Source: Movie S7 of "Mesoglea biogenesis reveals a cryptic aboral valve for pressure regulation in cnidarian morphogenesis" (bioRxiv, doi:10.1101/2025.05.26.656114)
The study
The authors examine how the mesoglea, the matrix layer between the two tissue layers, forms and how it relates to internal fluid pressure as the larva becomes a polyp. They use knock-in lines, drugs, mutants and artificial inflation.

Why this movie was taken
It compares FGFRb knockout mutants with their siblings (controls) in a cavity inflation assay. A glass needle holding fluorescein (FITC) solution is inserted into the oral opening, and injection pressure and duration are controlled to inflate the cavity gradually. By the file order the parts are: 1, sibling; 2, mutant, early response; 3, mutant, late response. The display appears inverted, so dye looks dark on a pale background. Frames were recorded every 1 s under a dissection microscope; playback time is not real time. The bar is probably 200 µm (from the matching figure; not printed in the frames seen). Exact age is not stated.

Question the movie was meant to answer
How does the body respond to inflation, does dye leave it and, if so, where, and does this differ between mutant and sibling?

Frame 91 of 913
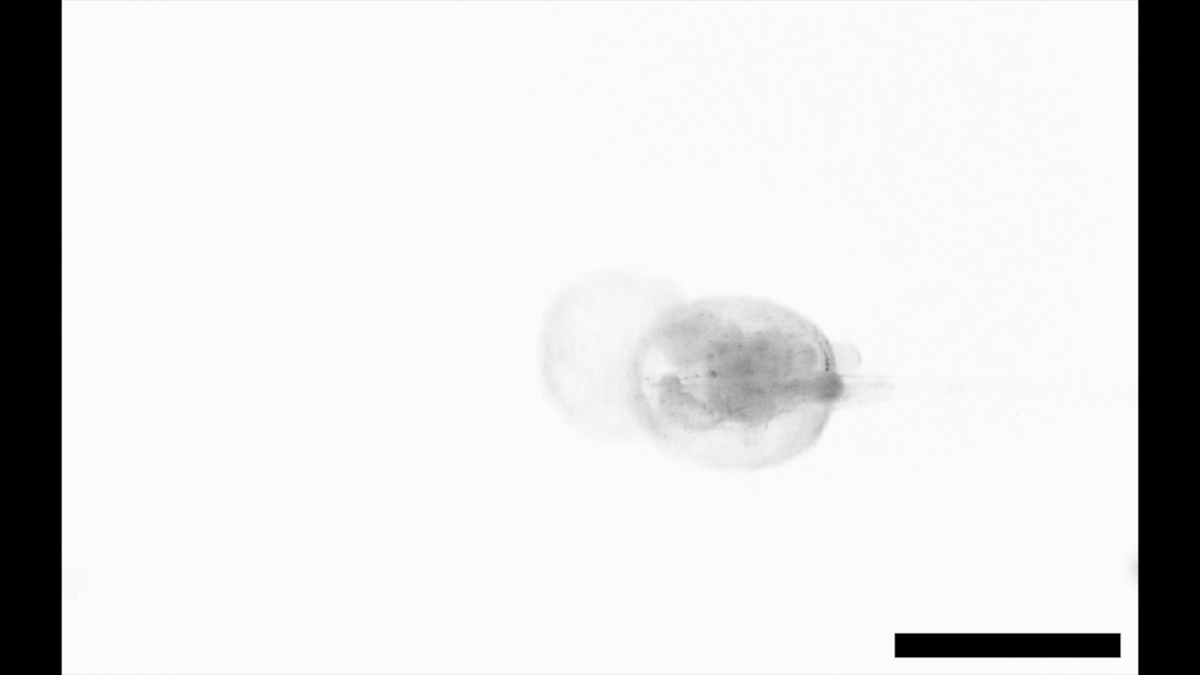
The subject is a *Nematostella* young polyp, named on the title card as the sibling, so it should show the response with FGFRb function intact. It is essentially a two-layered sac: outer ectoderm and inner gastrodermis, with the mesoglea between them, enclosing a gastric cavity whose main opening is the mouth. In cnidarians like this one, cavity fluid serves as a hydrostatic skeleton. Pressure stretches the wall, muscles contract against it, and a closed mouth and pharynx hold the fluid in. The mesoglea probably helps set how far the wall yields and whether it recovers. Inflation through the mouth therefore tests both wall compliance and the body's ability to retain or release fluid.

The needle already sits at the mouth, and small bumps beside it may be contracted tentacles or tentacle buds. The stronger signal in the oral half follows the lobes of the pharynx and mesenteries, so it is probably their thick tissue glowing on its own rather than injected FITC. The much paler round shape joined to it has a textured rim like tissue, not the soft edge of spreading dye. It is probably the thin-walled aboral end, partly tilted, which makes the animal about 265 µm long and 155 µm wide if the bar is 200 µm. No dye lies clearly outside the body, and inflation does not seem to have begun.

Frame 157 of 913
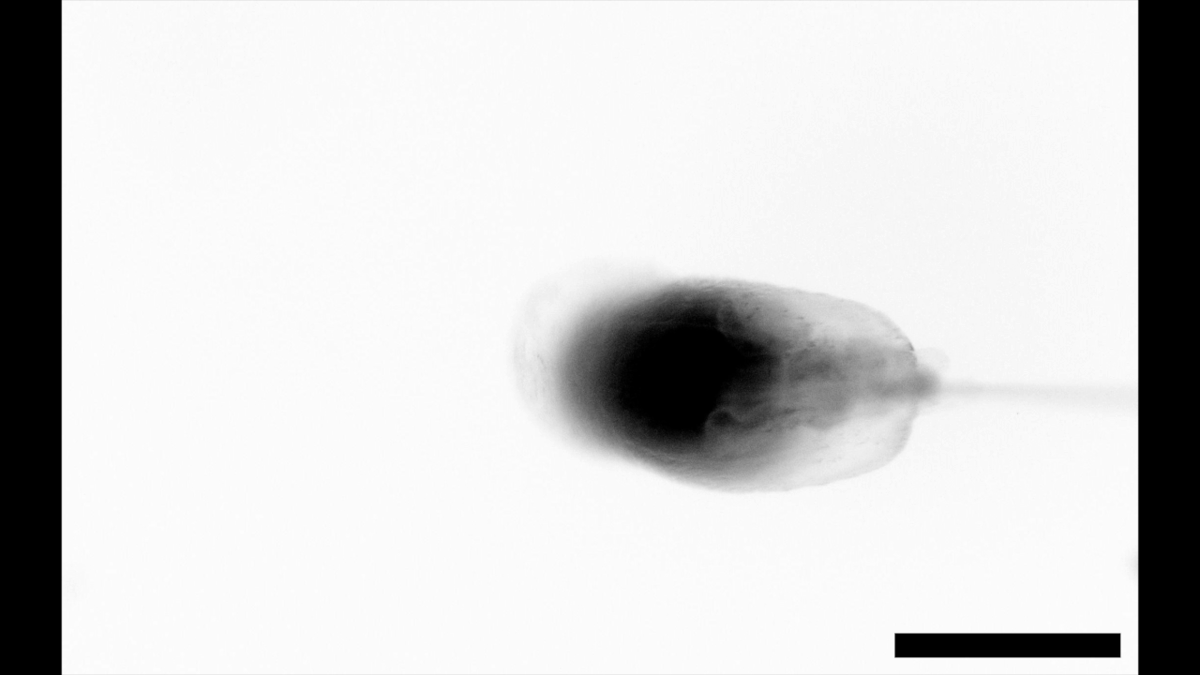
The sibling's gastric cavity is now filling, and the body wall yields along both axes, somewhat more in length than in girth. After a quiet stretch, FITC appears first in the aboral cavity, beyond the pharynx and mesenteries, which remain paler folds projecting into the dye. The dye pool then enlarges steadily. The body lengthens from about 265 to 355 µm, roughly a third, while widening from about 155 to 190 µm, roughly a quarter, and it pushes its oral end back along the needle. If each original image is one second, this takes well under a minute, too fast for growth, so cells and mesoglea are probably being stretched passively. The modest bias toward length may come from circumferential resistance in muscle or matrix, or simply from unfolding and straightening of a contracted, tilted body.

No dye plume leaves the mouth or flank, so the mouth appears to seal around the needle. The thin aboral wall stays ahead of the advancing dye as a pale cap, which is tissue not yet backed by dye and not a leak.

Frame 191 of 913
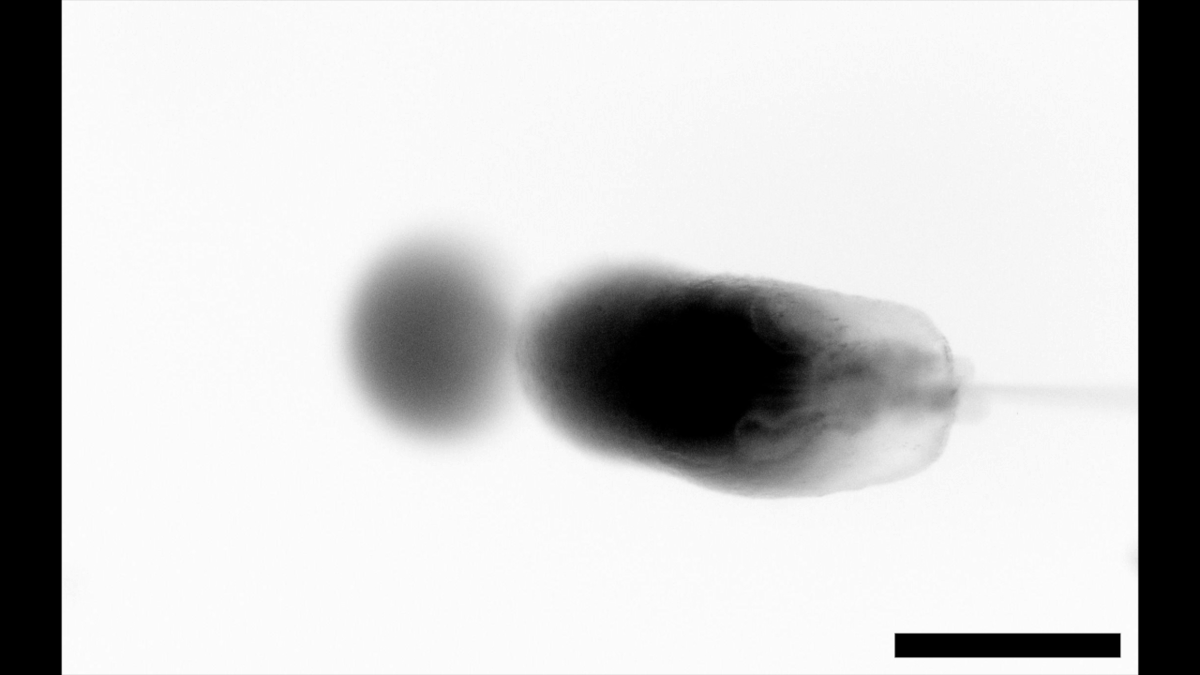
The sibling now releases cavity fluid through its aboral pole, after pressure has spread FITC closer to the aboral wall. The body first lengthens further, to about 405 µm, with no dye outside as late as frame 177. A faint puff is present by frame 179, and by 181 it is a round cloud about 105 by 130 µm, joined to the pole by a narrow neck. It reaches about 150 by 190 µm by frame 191, and its total dye rises almost evenly, so release continues rather than ending with one puff. This sudden start from one spot suggests a small opening giving way at a pressure threshold, rather than seepage through the epithelium.

The body stays full and shortens slightly, to about 390 µm, as the oral end draws back around the needle. That fits partial pressure relief, though muscle contraction could contribute. An aboral pore acting as a safety valve is the likelier explanation. In the study's companion inflation of a primary polyp, the same pole releases dye, the body later refills with the pole shut, and it then releases again, which a tear should not do. In this animal a local tear is not excluded. The mouth shows no comparable plume.

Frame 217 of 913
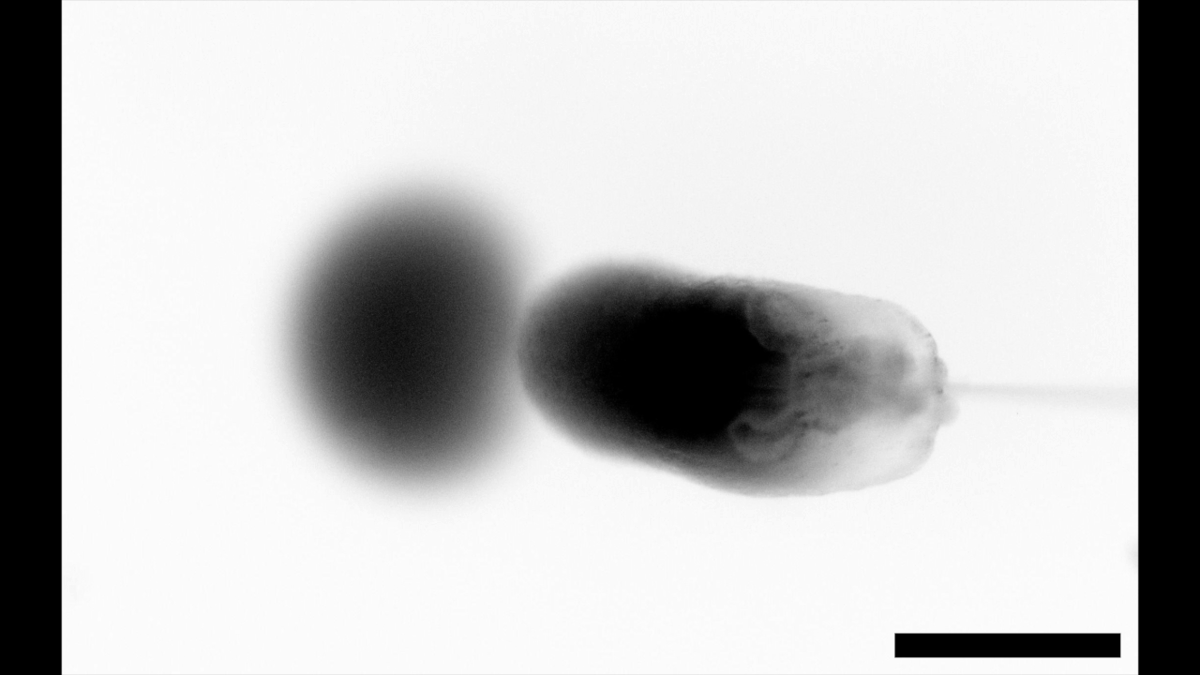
The sibling keeps venting through its aboral pole. FITC outside grows from about 150 by 190 µm to roughly 210 by 280 µm and becomes denser, so dye is still being added rather than the first puff merely spreading. The amount outside rises by a nearly equal step from one distinct image to the next, so the outlet passes fluid steadily, with no sign of pulsed opening.

The body stays about 210 µm wide and shortens only slightly, from about 390 to 375 µm, as the oral end draws toward the aboral end. That volume loss looks too small to supply the cloud, so fluid from the needle is probably passing through the cavity and out of the pole, holding pressure near a plateau. The small shortening could be elastic recoil or muscle contraction.

The mouth still seals around the needle and the flanks release no dye, so the outlet remains local. No closure is visible, leaving pore versus tear unresolved in this animal.

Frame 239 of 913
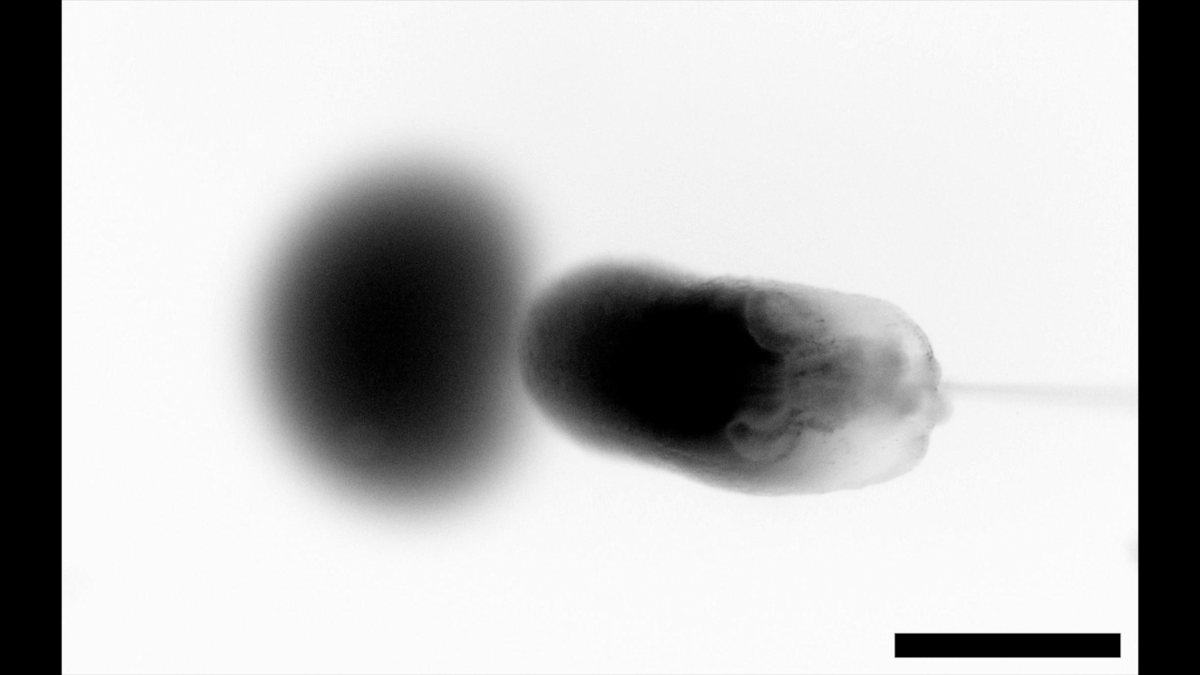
The sibling has settled into flow-through: fluid keeps leaving at the aboral pole while the body holds nearly constant size, so inflow and outflow are probably close to balanced. The external FITC cloud grows from about 210 by 280 µm to 250 by 330 µm. Fluorescein diffuses fast enough to explain part of that spread, but diffusion alone would dilute the cloud, and its core instead becomes denser, so the cavity is still supplying dye.

The body remains about 375 by 210 µm, with no collapse or sudden surge. An enlarging tear would more likely produce those, so this modestly favours a stable outlet, though a small fixed tear would behave the same way. The outlet itself cannot be seen.

At the oral end, the rim becomes slightly more lobed and the mesentery folds shift a little, perhaps through local muscle contraction or slight pressure relief. The mouth and flanks still show no leak.

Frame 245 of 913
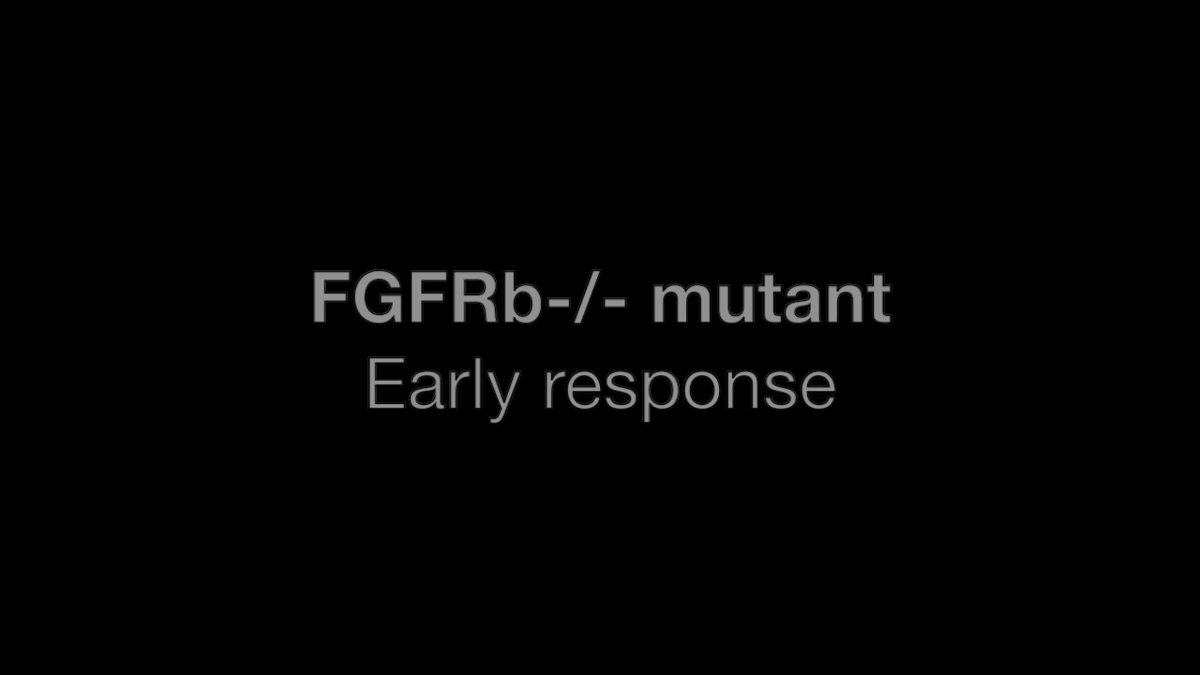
The sibling record ends with the animal still inflated and its external FITC cloud still at the aboral pole, so neither closure of the outlet nor deflation was captured. A regulated pore and a small tear therefore both remain possible. The title now names the FGFRb-/- mutant's early response, but no mutant animal is visible yet.

FGFRb is a receptor tyrosine kinase. In other *Nematostella* work, it marks ring muscle cells at future tentacle sites and supports polyp growth and tentacle development. Its loss could plausibly alter muscle, matrix or outlet formation, and each would leave a different sign. A weaker wall should stretch more at a given pressure, a missing aboral outlet should let the cavity overfill without a polar plume, and a poorly sealing mouth should leak around the needle. Comparing early distension is useful only if the injection pressures match, and one animal per genotype cannot show how variable the response is.

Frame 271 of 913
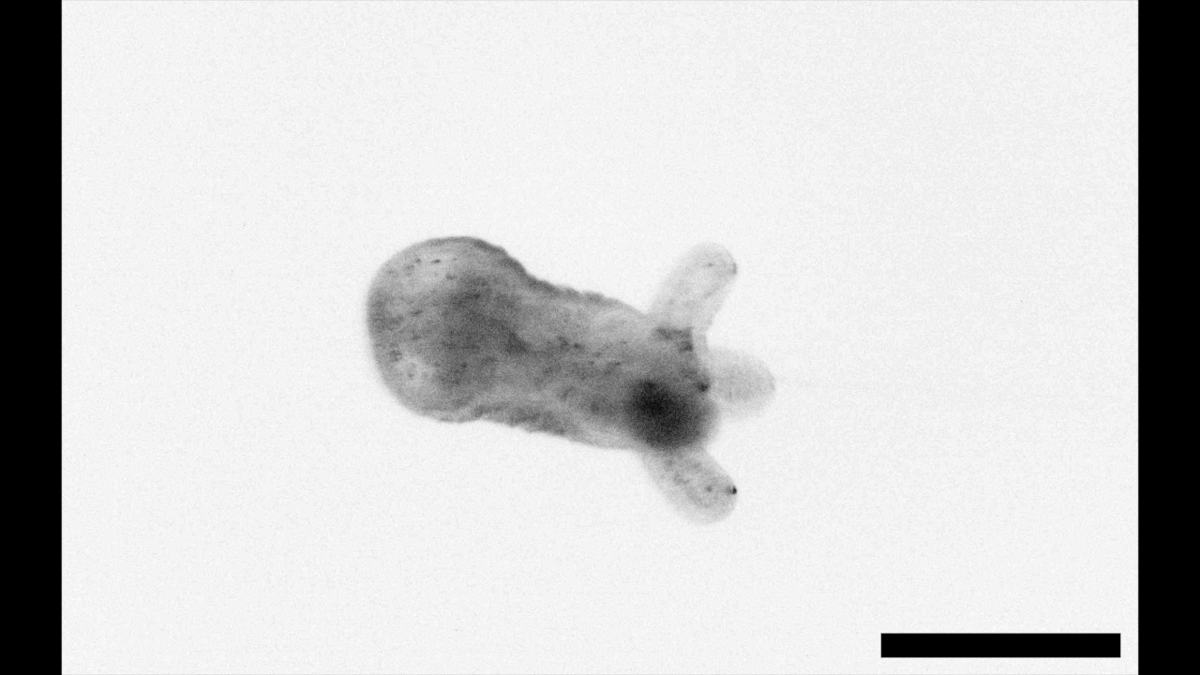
The FGFRb mutant enters the assay as a polyp with a relaxed, slack wall, apparently before much inflation. Its trunk narrows to about 115 µm behind a rounded aboral end about 155 µm wide, in a body about 300 µm long if the bar is 200 µm. The trunk surface is wrinkled, which suggests low internal pressure, partial ring-muscle contraction, or both. The densest signal is a blurred spot at the oral end beside the tentacle bases. It is probably a fourth tentacle seen end-on and out of focus, since primary polyps normally carry four, rather than dye at the needle tip. The weaker, patchy signal elsewhere may be autofluorescence, and no plume lies outside the pole, flank or mouth.

The extended tentacles show that losing FGFRb did not prevent these from forming. In other work, mutants complete metamorphosis but have shorter bodies and tentacles than siblings, and the receptor's role in budding concerns later, feeding-dependent tentacles (PMC7467937). The sibling began slightly shorter and more contracted, about 265 by 155 µm, with only bumps at the mouth, so contraction or age may differ. Relative stretch from each animal's own start is therefore the fairer comparison.

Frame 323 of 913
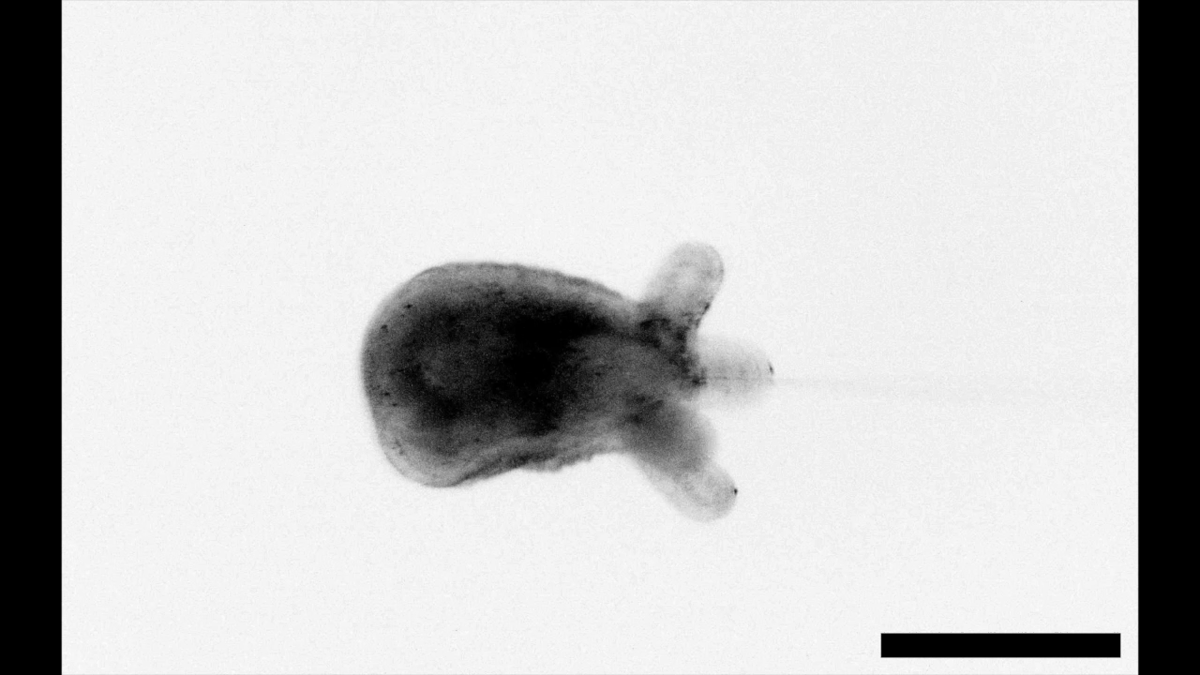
The mutant's gastric cavity is now filling, and so far its wall yields mostly in girth. The aboral end widens from about 155 to 190 µm and the narrow trunk behind it fills out to roughly 165 µm, while length stays near 290 to 300 µm. The sibling, by contrast, stretched in length as well as girth. Weak circumferential resistance in ring muscle or mesoglea could explain this, but so could simple unfolding of a constricted, wrinkled trunk, and some wrinkles remain on one flank.

Widening begins before much FITC appears, so dye-free fluid may be entering first or ring muscle relaxing. Dye then builds up aborally around a paler area, perhaps a fold, and spreads orally around the pale pharynx, leaving the tentacles largely unfilled. The blurred tentacle at the oral end lengthens and pales as the body turns. No plume leaves the pole, flank or mouth, but the sibling also held its dye at first, so this does not yet show a missing outlet.

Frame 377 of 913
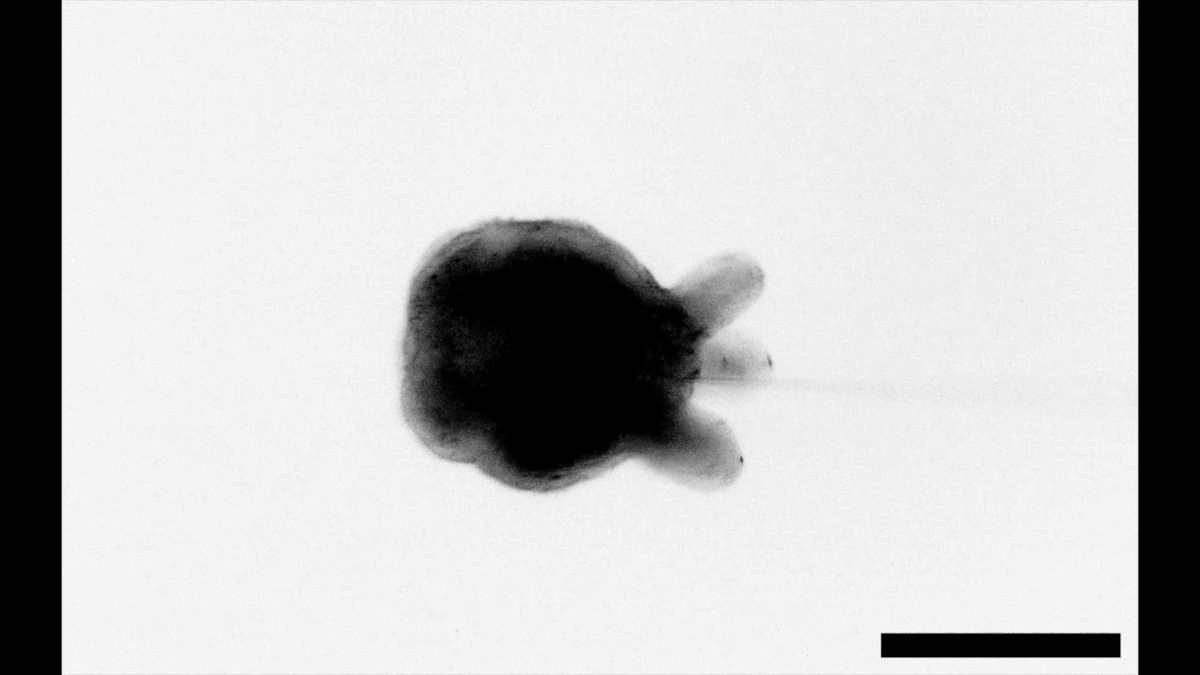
The mutant keeps taking in fluid, and its trunk now balloons sideways while the body shortens. The middle trunk widens from about 165 to 225 µm, wider than the aboral end, and the wrinkled flank becomes a smooth bulge. Unfolding the narrow trunk therefore no longer seems a sufficient explanation; the wall there is probably being stretched as well.

Widening is gradual, but most shortening comes later, from about 280 to 250 µm, as the aboral end moves toward the mouth. Passive filling need not shorten a sac, so longitudinal muscles are probably contracting, although a wall stiffer lengthwise than around its girth could behave similarly. A notch separates the bulge from the aboral end, perhaps a ring contraction or a stiffer band.

FITC fills the trunk densely and spreads into the tentacle bases, showing they connect with the cavity. The aboral wall remains a paler rim, and no plume leaves the pole, flank or mouth. Fluid is still retained, but unmeasured pressure prevents concluding that the outlet is missing.

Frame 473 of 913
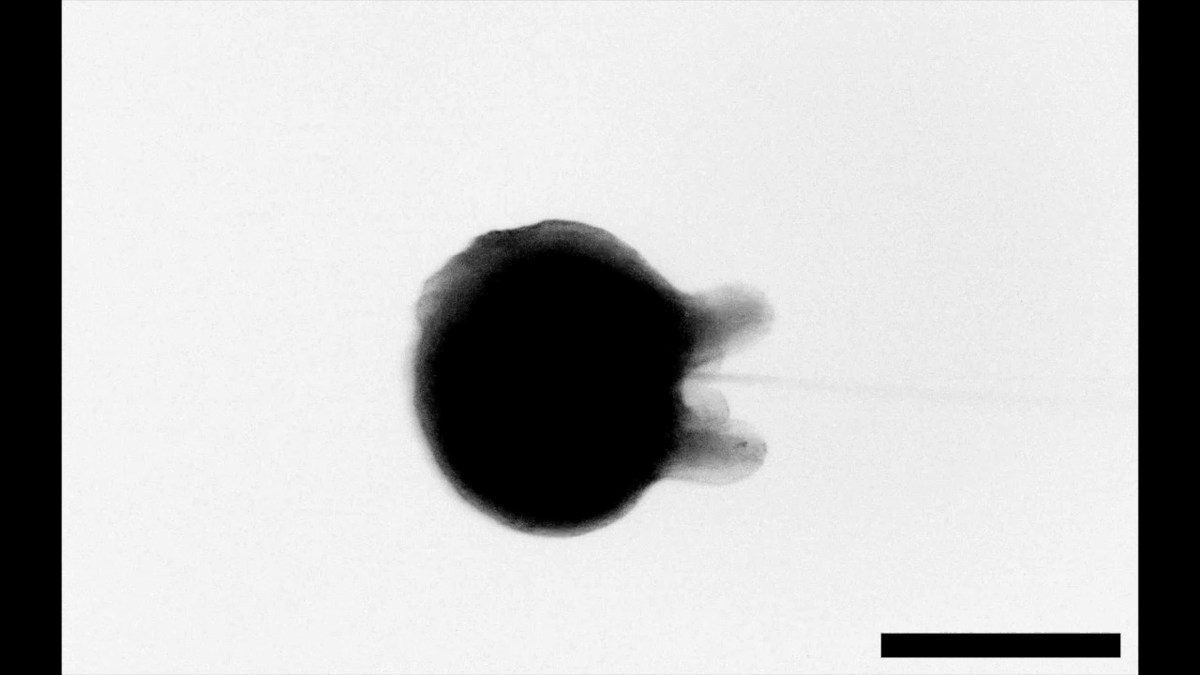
The mutant is rounding into a nearly spherical, fluid-filled sac and still retaining its dye. At first the aboral end narrows and pales while FITC gathers in the trunk, so contraction there probably pushes fluid orally. The trunk then swells, absorbing the notch and leaving the aboral tissue as a shrinking pale crescent displaced to one flank, partly perhaps because the body tilts. Width rises from about 225 to 265 µm while length falls slightly, to about 230 µm. A sphere suggests wall tension nearly equal in all directions, without the resistance that probably kept the sibling elongated, although longitudinal contraction or foreshortening could contribute.

Late on, the oral surface draws inward around the needle and the tentacles shift, yet the mouth still seals. No plume leaves the pole or flanks. Treated as simple ellipsoids, this body and the venting sibling have similar volumes, so retention hints at an absent or resistant outlet but does not establish it.

